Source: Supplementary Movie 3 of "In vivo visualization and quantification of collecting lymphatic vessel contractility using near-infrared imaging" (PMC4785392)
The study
The authors surgically expose the collecting lymphatic vessel under the flank skin of anaesthetised mice, infuse a near-infrared tracer (P20D680) into the inguinal lymph node, and develop ways to film and measure vessel function through a fluorescence stereomicroscope.

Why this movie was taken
It is part of the basic description of the preparation, a close view of one flank vessel in a 6-week-old Prox1-GFP mouse after tracer infusion. Only the GFP signal is shown (greyscale, single panel), not the tracer. Prox1-GFP marks lymphatic endothelial cells in the vessel wall; the paper says valves are recognised by their stronger GFP. Surrounding tissue shows some green autofluorescence. 63x magnification, no scale bar. The printed clock runs from 0 to about 80 s, roughly 0.2 s per frame; playback is 10x normal speed. The direction of lymph flow is not marked in the frames.

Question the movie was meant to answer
How do the vessel wall and the valve behave over time on either side of the valve after tracer infusion?

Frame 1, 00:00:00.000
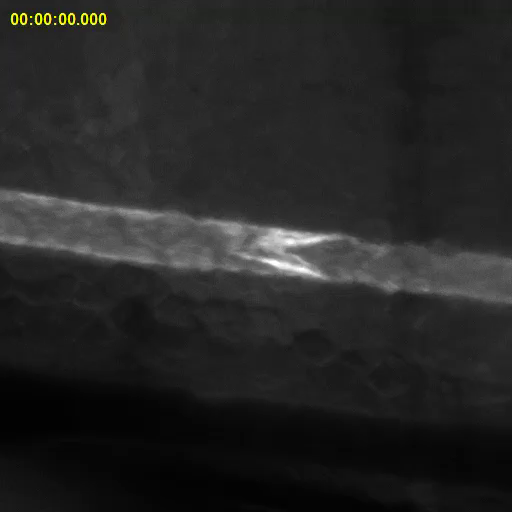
This is a collecting lymphatic, a vessel that pumps its own lymph. Prox1-GFP marks the lymphatic endothelium lining the tube and covering the valve leaflets. The muscle cells around it, which do the squeezing, carry no label, so their activity can be read only from wall movement. In collecting lymphatics generally, pacemaker depolarisation opens calcium channels in the muscle and the segment between two valves (a lymphangion) contracts. Pressure then opens the downstream valve and shuts the upstream one. Stretch from filling raises contraction rate, while flow inhibits it, partly through endothelial nitric oxide (PMC12148206). Infusing tracer into the inguinal node adds fluid, so the movie asks how the wall on each side and the valve between them handle this load.

At time zero the endothelium forms a continuous tube, and the valve stands out by its stronger GFP, consistent with high Prox1 in valve cells. The leaflets run from the walls into the lumen as a tapering funnel. Leaflets normally taper downstream, so forward flow is probably toward the narrow end; in another movie of this study, tracer leaves the node along this route and the valve appears to taper away from the node. The lumen is patent on both sides with no local constriction, but one frame gives no reference width, so it cannot show whether the wall is contracted or relaxed, or whether the leaflets meet.

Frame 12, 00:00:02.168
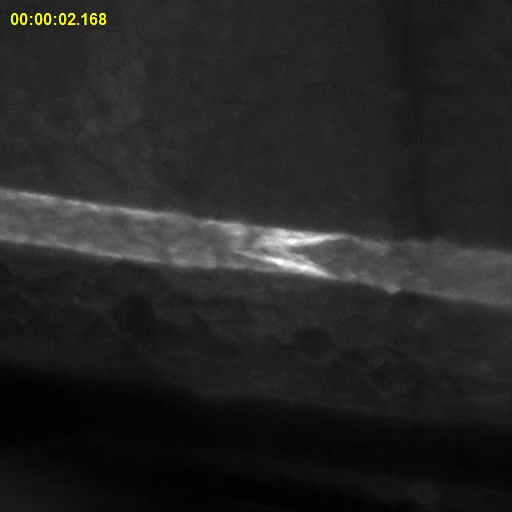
The vessel shows no contraction in these two seconds, and the segment on the wide side of the funnel has begun to fill. That segment widens slightly, by roughly a tenth, while the narrow-side segment keeps the same width and no narrowing passes along either side of the valve. The unlabelled muscle is therefore probably between contractions. Filling that starts on the probable upstream side fits lymph arriving from behind, though local loss of muscle tone would look the same. A pause this short is unremarkable: lymphatic muscle usually rests for seconds between pacemaker-driven beats, so it cannot tell us whether the infused fluid has sped up, slowed or silenced the pump.

The strongly GFP-positive leaflets keep their converging funnel shape, with no swing that would indicate a pressure reversal across the valve. The valve as a whole sits very slightly farther toward its wide end, while the neighbouring fat cells barely move. That small shift could be breathing motion or a gentle pull along the vessel from a segment outside the field, so on its own it is not evidence of local pumping.

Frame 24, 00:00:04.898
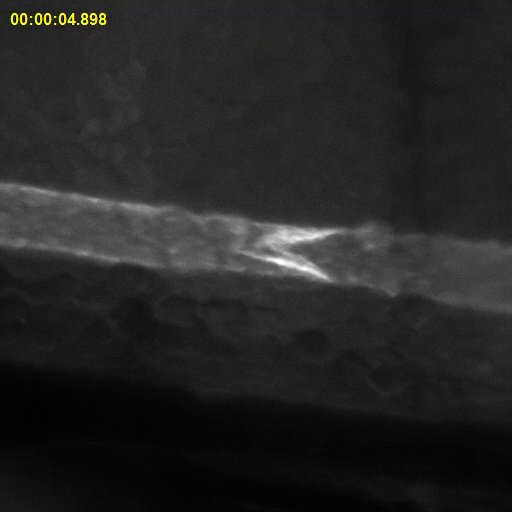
The vessel is now widening on both sides of the valve, probably its filling phase as the muscle relaxes. Opposite walls move apart while the nearby fat cells barely move, so this is dilation rather than tissue drift. Diameter rises gradually, by roughly a fifth on the narrow side of the funnel and somewhat more on the wide, probably upstream, side. The wide side continues a widening it had already begun, whereas the narrow side gains most of its width late in the interval. The earlier, narrower vessel was therefore partly contracted or underfilled rather than fully relaxed.

Underneath, muscle calcium is probably falling, so myosin disengages and lymph pressure stretches the wall. Dilation on both sides could reflect electrically coupled muscle relaxing together, or pressure shared through an open valve. Passive inflation by infused fluid would look similar.

The leaflet attachments are carried apart with the wall, yet the leaflets still converge without inverting. Whether their free edges have parted cannot be resolved.

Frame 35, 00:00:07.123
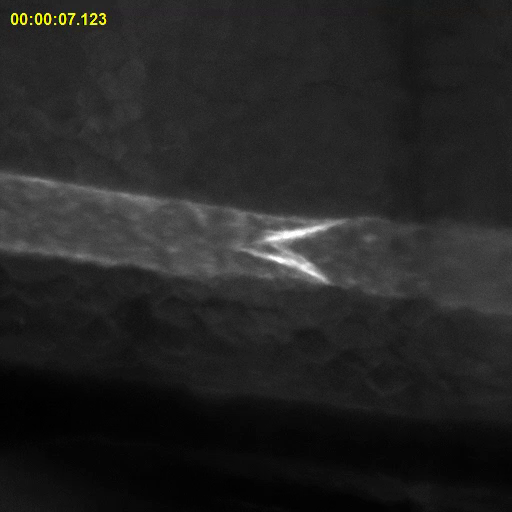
The vessel is still in its filling phase. Both segments widen steadily by roughly another quarter, with no constriction on either side, so the muscle is probably still relaxing while lymph stretches the wall. Most of the movement is in the wall facing away from the fat; the fat-side wall moves less, perhaps because that tissue supports it. The uneven wall just on the wide side of the valve also smooths out, as expected of a slack wall being stretched.

The valve changes with it. One leaflet, until now a broad, diffuse fold, becomes a thin, straight, sharply defined band about halfway through the interval, and a clearer space opens between it and the wall. The widening wall has probably pulled its attachments apart, tightening the leaflet and enlarging the sinus behind it. A slight rotation could add to the sharpening.

Similar dilation on both sides gives no sign of a large pressure difference. The leaflets keep converging, and whether their edges meet remains unresolved.

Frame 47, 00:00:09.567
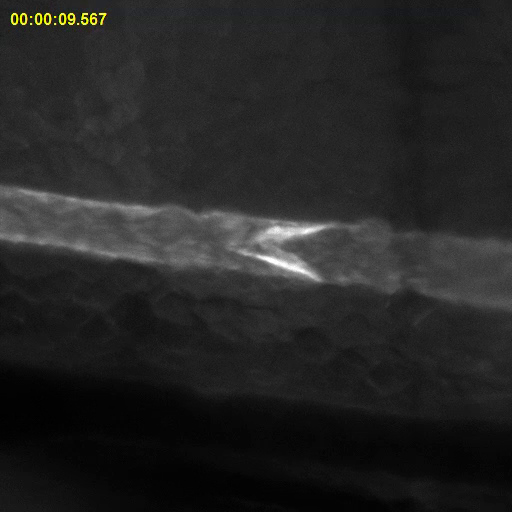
The vessel has switched from filling to contraction. It reaches its widest at about 7.5 s, then narrows on both sides of the valve by about a third on the narrow side and a quarter on the wide side. The fat cells stay almost still, so the muscle has probably fired: calcium enters, myosin engages and the wall squeezes lymph onward. This reversal makes simple inflation by infused fluid a weaker explanation for the earlier widening, though emptying through a segment outside the field could contribute.

Both sides narrow together, with no visible travelling wave. In other lymphatics, excitation spreads through coupled muscle at millimetres per second, probably too fast to resolve here.

Small bulges and notches appear in the wall beside the valve, probably from uneven shortening or buckling. The attachments draw closer, and the leaflet farther from the fat changes from a taut band to a broad, folded sheet, reversing its earlier tightening. The funnel does not invert; whether its edges meet remains unresolved.

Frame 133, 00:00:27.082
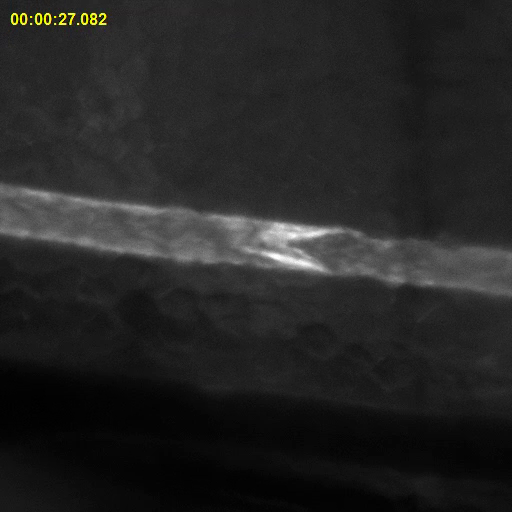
The vessel is pumping with a working one-way valve, and two full beats pass here. After a minimum near 10.8 s both segments refill, and the GFP-bright leaflets swing together into one dense midline strip by about 15 s. The narrow-side segment reaches its maximum near 16.4 s, begins to narrow, and the leaflets part about a second later, at 17.5 s. The wall is narrow again by 19.5 s. The next beat repeats this: leaflets joined by 23 s, maximum near 25.2 s, leaflets apart by 26.7 s. The valve is therefore open in a contracted vessel at 27.1 s.

The two sides behave differently while the valve is closed. From 22.9 to 25.2 s the narrow-side segment widens by another third, but the wide side hardly gains. The fat-side leaflet bows toward the wide side, as expected if pressure is higher on the narrow side, probably from lymph pushing back as muscle relaxes. This supports forward flow toward the narrow end. During narrowing the wide side then shrinks at least as early, and clearly ahead in the second beat, which would raise upstream pressure and reopen the valve.

Stretch of the attachments could help bring the leaflets together, and tracer imaging would be needed to test the seal. The leaflet tightening near 7 s went only a small part of this way, so it may have been stretch or incomplete closure.

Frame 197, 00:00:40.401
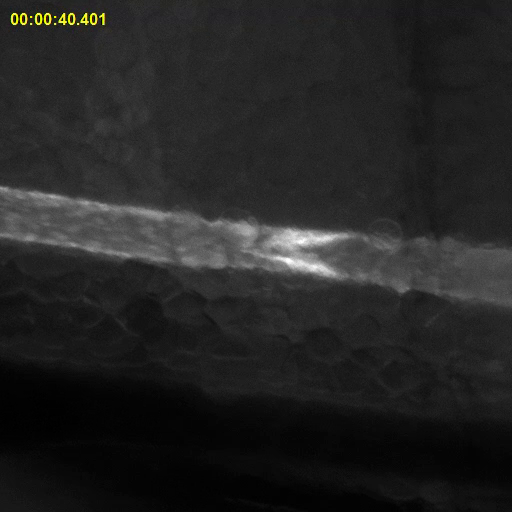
The vessel repeats its pumping cycle, and the valve responds to more than wall stretch. The leaflets are still apart in the partly filled vessel at 30.8 s, join into a midline strip by 31.6-32.0 s and stay joined while the narrow-side segment widens by about a third, to its maximum near 34.2 s. The wide side stops widening once they join. At 35.6 s the narrow side has already returned to about its 30.8 s diameter and the wide side is narrower than it was then, yet the valve remains closed. It opens at about 35.8 s, before the wall reaches its narrowest near 37.6 s. The same or smaller width with opposite valve states weakens stretch as the main closing force and favours a pressure difference.

The narrow-side segment probably ejects lymph forward while the closed leaflets block backflow, until contraction upstream, or falling downstream pressure, opens them. Reopening again lags the onset of narrowing by more than a second.

By 40.4 s the vessel is refilling with its valve open, much as it was 9.6 s earlier. Maxima about 9 s apart suggest six to seven beats per minute. The rounded outlines on the wall, probably fat cells, emerge with sharper focus rather than newly arriving.

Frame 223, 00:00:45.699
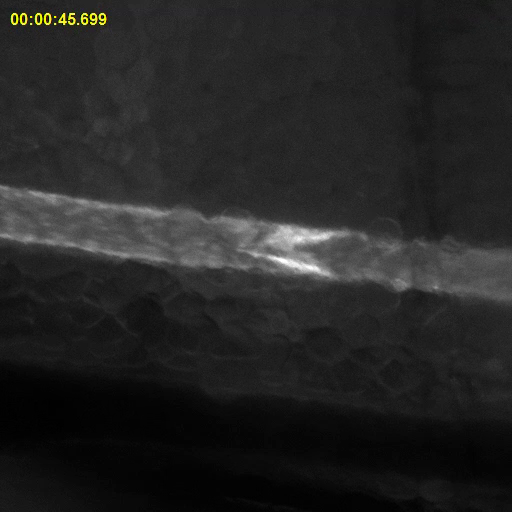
The vessel runs through one more beat of the same cycle, which shows that the narrow-side segment keeps filling after its valve closes. The leaflets are still apart at 41.2 s, join into the midline strip by 42.2 s and stay joined while that segment widens by roughly another quarter, to its maximum near 43.7 s. The wide side barely changes meanwhile, so the closed valve appears to separate the two segments. Lymph passing forward through this valve cannot easily explain the late filling. It more likely enters from beyond the narrow end or from an unseen branch, though a leak between the leaflets is possible.

The leaflet bases also bow further toward the wide side, turning the tapering funnel into a blunt Y, as expected if narrow-side pressure keeps rising.

Dilation, already under way at 40.4 s, takes more than 3 s to its maximum, but the wall narrows back to the same width in about 2 s, consistent with slow filling and active muscle shortening. Narrowing starts on both sides at nearly the same time, but the wide side completes half of it about 0.4 s sooner. The leaflets remain joined at 44.9 s as narrowing proceeds and are apart by 45.7 s, again opening after contraction starts. Maxima about 9.6 s apart suggest roughly six beats per minute.

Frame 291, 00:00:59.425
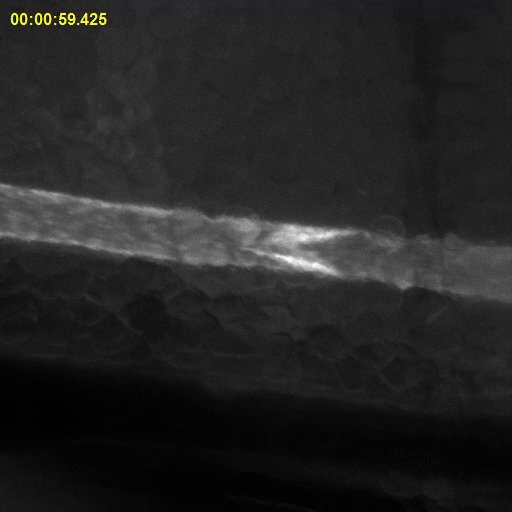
The vessel has completed another similar beat, so the pump and valve show no sign of failing under the load. After its narrowest point near 46.9 s, the narrow-side segment fills in two stages. It widens slowly, by roughly a quarter over about six seconds, with the leaflets apart, so forward flow through the valve could contribute. The leaflets converge around 53.6 s and are joined by 54.8 s, and the segment widens quickly by another quarter to its maximum near 55.2 s, while the wide side stays unchanged. At 56.0 s the valve is still shut; the wide side has by then lost most of its extra width and the narrow side has only begun to narrow. The leaflets are apart by 57.0 s, before the vessel is fully narrowed at 58.2 s. Upstream pressure has therefore probably already exceeded downstream pressure, so the last narrowing may accompany forward flow through the open valve. Where the wide side's lymph goes before the leaflets part is not visible; it may move along or back within that segment, or leak through.

The vessel sits narrow with its valve open for much of this beat and is wide only briefly. Isolated lymphatics usually rest dilated between short contractions, so muscle tone here may be high. Alternatively, a pressure pulse from a segment outside the field could stretch the wall, making part of the narrowing elastic recoil. Diameter alone cannot separate these. Maxima are now about 11.5 s apart, so this cycle is clearly longer, equivalent to about five beats per minute.

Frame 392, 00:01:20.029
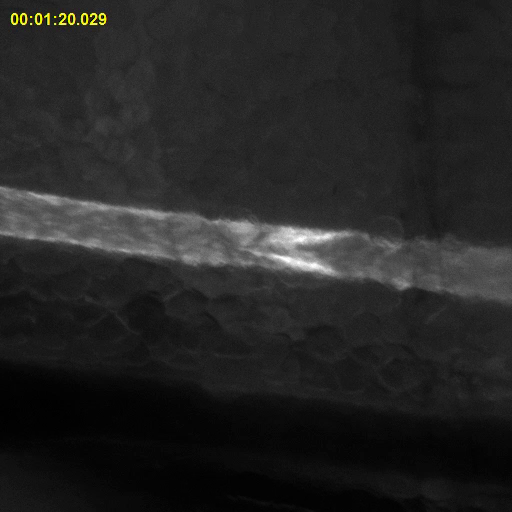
The vessel is still pumping: two more beats pass, with maxima near 65.6 and 76 s, and both show filling in two stages. In the first, the leaflets join at about 64.5 s and part by 67.2 s. In the second, the narrow-side segment is at its narrowest near 69 s and has widened by about a fifth at 74.1 s with the leaflets still apart, so early filling could include lymph passing forward through the valve. The leaflets are joined by 75.3 s and form the blunt Y at 76.5 s, just after the segment reached roughly half again its narrowest width. The wide side stops widening when the leaflets join, so the later filling again suggests pressure from beyond the narrow end. By 77.8 s most of the width is lost and the valve is open; it stays open in the narrow vessel to 80.0 s.

This valve behaves as expected of an outlet for the wide-side segment. In both beats that segment narrows faster, reaching half its narrowing about 0.6-0.8 s before the narrow side, and the leaflets part after that. Upstream pressure therefore probably rises past downstream pressure and opens them.

The maxima are 10.3-10.4 s apart, slightly faster than the preceding cycle but slower than the first four, and the narrow side dilates slightly less than before. The infused vessel therefore shows sustained cycling, although GFP alone cannot measure flow or leak.

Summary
This collecting lymphatic cycles between filling and emptying, and its valve opens and closes with each beat after the first. Unlabelled muscle probably drives the narrowing, while Prox1-GFP shows the endothelium and leaflets following it. The narrow-side segment reached eight maxima, near 7.4, 16.4, 25.2, 34.2, 43.7, 55.2, 65.6 and 76 s, averaging about six beats per minute. Intervals lengthened from about 9 s to 10-11.5 s. The first dilation moved the leaflets only a small part of the way. In each of the next seven they joined, near 15, 23, 31.6, 42, 53.6, 64.5 and 74.7 s, stayed joined for about 2.4-4.2 s while the wall passed its maximum, then parted abruptly as it narrowed.

A reversing pressure difference probably moves the leaflets, although pressure and flow were not measured.

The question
The two sides dilate and narrow in the same rhythm but not identically. Both widen while the leaflets are apart. Once the leaflets join, the wide side stays almost level, while the narrow side widens by another 15-35%. Narrowing starts on both sides within a few tenths of a second, but in most beats the wide side then shrinks faster, up to about 0.8 s ahead at half-narrowing, and the leaflets part roughly a second or more after narrowing begins. In the first beat, with no closure, both sides peak and narrow together. This fits a valve that separates the segments when shut and opens as upstream pressure rises. No wave is resolvable: contraction waves elsewhere travel at 8-10 mm/s (PMC7600536). At 30.8 and 35.6 s the narrow side has similar width with opposite valve states, so width alone does not set closure.

The movie answers clearly for wall rhythm and leaflet movement, but only partly for function. It cannot show flow, a tight seal, or where contraction is first triggered. It has no pre-infusion period, but the study's companion movie of one vessel before and after infusion does: before, it beat shallowly at about 8.5 per minute with the leaflets held apart; afterwards it beat at about 6 per minute with the leaflets repeatedly closing. The valve cycling here is therefore probably a response to the fluid load.

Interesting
1. The valve did not swing across the lumen during the first large dilation (near 7.5 s), when the wide side reached its greatest width. Isolated lymphatic valves need 10-20 times more back-pressure to close when fully distended (PMC12658363), so early fluid load may have held this one open; pressure may equally have been shared across it. Confidence is low: it is one beat, and contact at the leaflet tips cannot be excluded. Repeated infusions at set pressures, with tracer imaging, would test it.

2. The interval between beats lengthened by roughly a fifth, and the companion vessel also beat more slowly after infusion. Pressure speeds isolated lymphatics while imposed flow slows them (PMC12148206), so flow-induced inhibition is possible for the slower beat after infusion, and dissipating pressure for the later lengthening. Temperature or anaesthesia could contribute. Longer recordings with temperature control and eNOS inhibition would separate these.

3. The narrow-side segment keeps widening after closure while the wide side does not (53.6 to 55.2 s). Lymph pushed back from beyond the narrow end is moderately likely; an unseen branch, a leak or local muscle relaxation could contribute. The wide side then narrows before the leaflets visibly part (56.0 s), and where its lymph goes is unknown. Filming several lymphangions with tracer and muscle calcium reporters would identify both.

